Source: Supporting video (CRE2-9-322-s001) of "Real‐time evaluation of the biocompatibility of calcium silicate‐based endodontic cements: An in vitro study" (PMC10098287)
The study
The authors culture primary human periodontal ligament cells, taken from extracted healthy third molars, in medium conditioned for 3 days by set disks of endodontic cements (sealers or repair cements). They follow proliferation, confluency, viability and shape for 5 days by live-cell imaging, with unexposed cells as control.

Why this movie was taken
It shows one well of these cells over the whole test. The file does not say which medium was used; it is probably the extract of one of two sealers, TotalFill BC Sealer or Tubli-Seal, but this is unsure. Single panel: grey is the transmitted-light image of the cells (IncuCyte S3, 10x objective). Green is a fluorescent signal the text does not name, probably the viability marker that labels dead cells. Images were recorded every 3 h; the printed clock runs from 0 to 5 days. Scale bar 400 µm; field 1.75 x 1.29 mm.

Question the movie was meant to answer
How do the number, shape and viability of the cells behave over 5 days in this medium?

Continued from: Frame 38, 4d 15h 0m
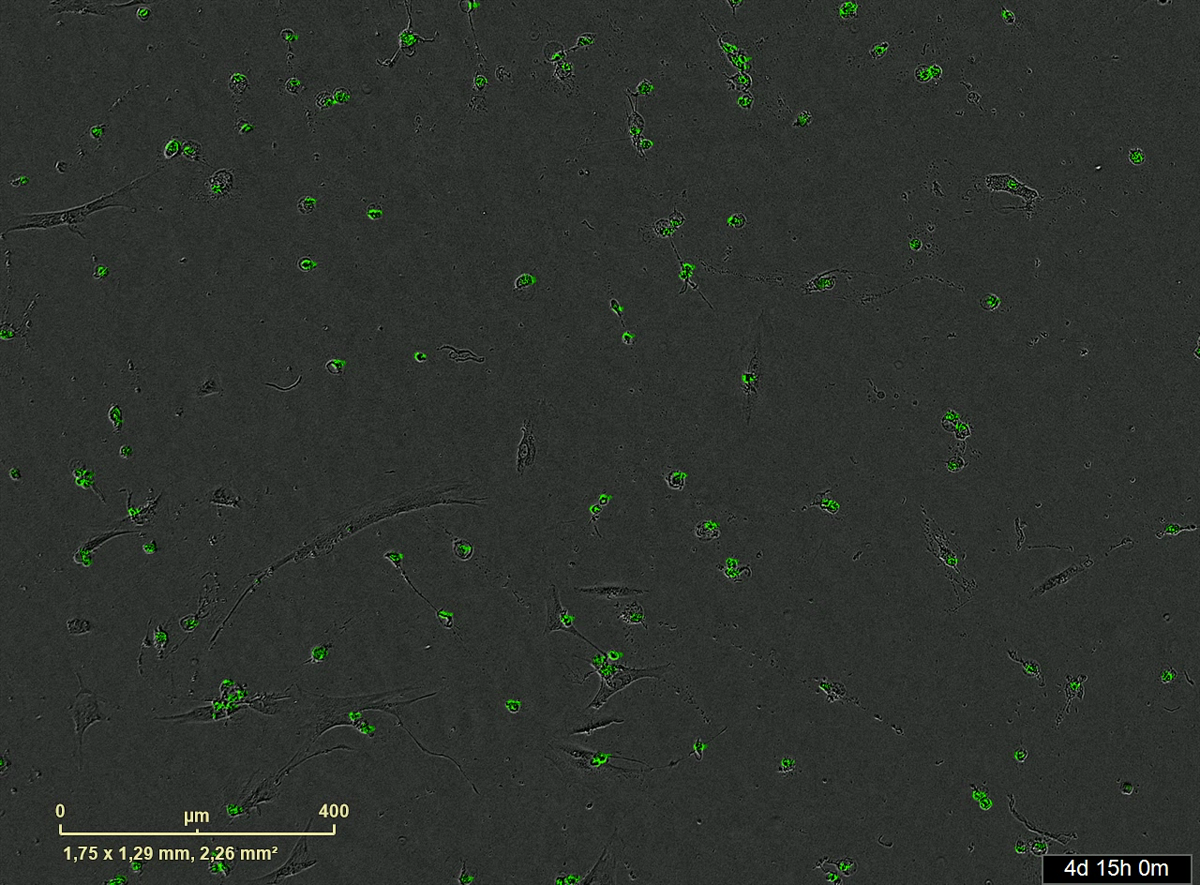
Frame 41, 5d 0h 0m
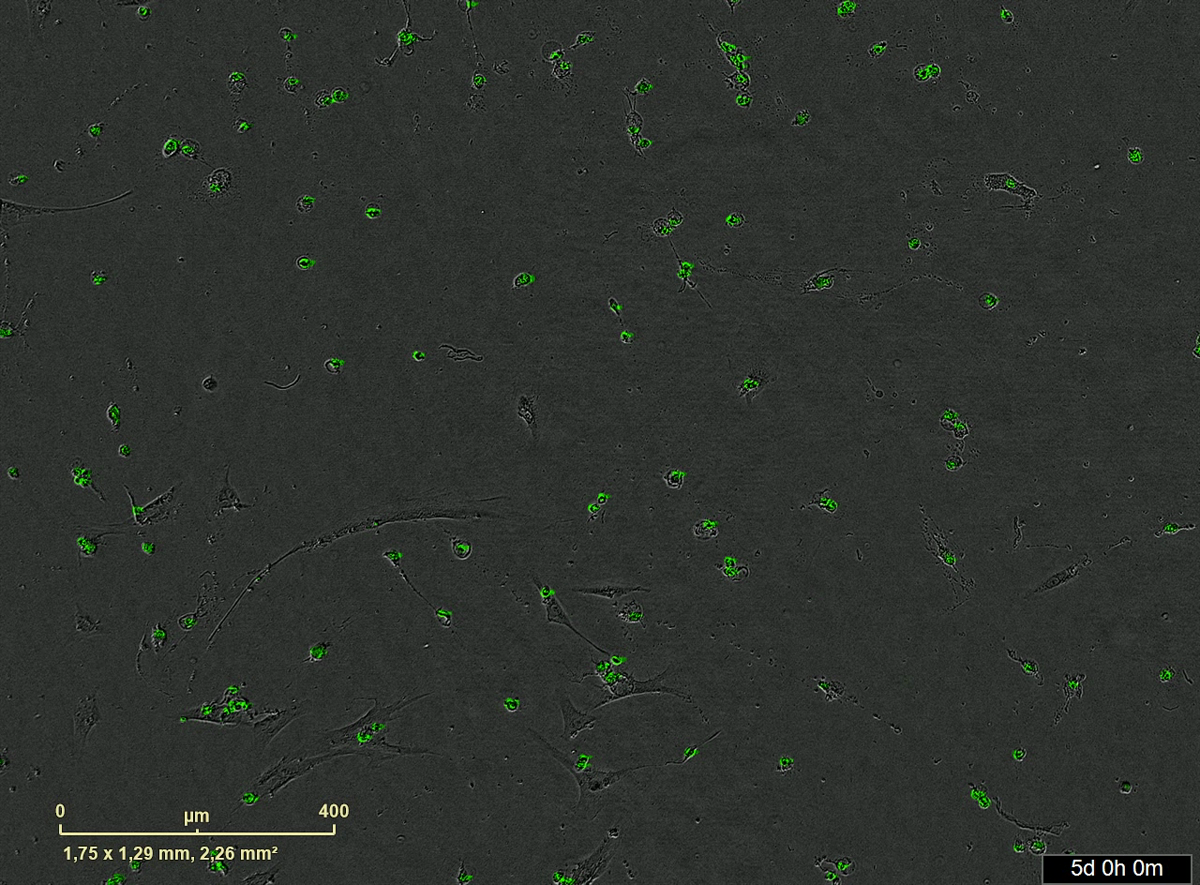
The test ends with a small, motile group of survivors, still divided between cells that spread and cells that contract. The long upper-left spindle crawls out of the field by 5d 0h, its thin tail trailing behind, so the local count drops by emigration rather than death. At lower left, the corpse-carrying cell draws in its long process by 4d 21h while its neighbour broadens toward it, and the two meet. A small compact cell at left spreads into a triangle. The lower-central spindle re-extends to the labelled body it had been tethered to, by 4d 18h, and is three-armed at the end, while the broad cell above it sends a long arm away from its dead clump. These moves need working actin and new adhesions.

Meanwhile the streaked cell's former partner crawls about 50 µm farther but compacts into a granular, unlabelled body. Another small cell stays balled from 4d 18h, and the central spindle collapses around the corpse of its former partner. Its own membrane state is therefore unclear, so regained motility was not secure. With no convincing division over five days, early lethal injury left sparse survivors that never rebuilt a sheet.

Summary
Periodontal ligament cells depend on adhesion and actin-driven contraction to spread, crawl and normally proliferate into a sheet. At 0d 0h these were sparse, mostly attached spindles and broad cells, and few carried the marker. Within 3 h most retracted or broke up, and labelled spots rose from 4 to more than 50, compact and nucleus-sized, as expected if the marker reports membrane failure. That speed suggests acute chemical injury, though the agent is unknown.

By 15 h some contracted, unlabelled cells had respread, so their injury was reversible. From about 1d survivors migrated, and later they joined and parted from neighbours and moved attached corpses. Membrane failure continued at scattered times, with the last clear gain by 3d 12h. Shape stayed unstable: at 5d 0h some cells spread while others contracted, the central spindle collapsing around its corpse. Two end-to-end spindles by 12 h and a pair seen from 0d 21h may have come from divisions, but neither is convincing, and one member of the second pair was dead by 2d 3h. The survivors regained motility without rebuilding the population.

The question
The movie answers this partly. Viable cells fell sharply within 3 h, and the survivors did not visibly repopulate the field: compare 0d 0h with 1d 21h and 5d 0h, where dead, rounded remnants dominate. Shape went from spindles to rounded or blistered bodies, with recovery in a minority (2d 18h, 3d 15h). Viability loss was early and heavy, then slow: about 56 labelled spots at 3 h, 84 at 1d 6h and 100 by 2d 18h, with no clear new loss after 3d 12h.

Exact numbers are uncertain because the field shifts by about 0.1 mm at 0d 15h, cells cross its edges, carried corpses can make live cells look positive, and 3 h sampling can miss mitosis. Two other wells of the study stay almost unlabelled while their cells spread over much of the field, and a third dies only slowly after the first 15 h, so early mass death belongs to this well rather than to the imaging. Their media are not named in the files either, so the movie cannot attribute the toxicity to a particular sealer.

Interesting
Live cells carry dead neighbours. The central spindle bears the corpse of its own former partner, which lies at its upper end at 2d 18h and its lower end at 3d 15h. Carriage is fairly certain. Some corpses detach, so adhesion explains those, while engulfment remains possible. Confocal imaging of pre-labelled corpses with a pH-sensitive dye would test uptake.

Collapse can precede marker entry by many hours. The upper-right cell contracted by 2d 12h, was blebbed by 2d 18h and labelled by 2d 21h; a cell near the top blebbed by 2d 21h and was labelled by 3d 3h. This could reflect apoptosis with late rupture or slow energy failure. The order is clear here but the mechanism is not. Caspase and ATP reporters, with apoptosis or necroptosis inhibitors, would separate these.

Motility returns without evident proliferation. Survivors might be arrested by damage, held back by residual leachate, or too isolated to divide. I am moderately sure of the pattern, not its cause. EdU incorporation, p21 staining, and washout or reseeding at higher density would distinguish these.

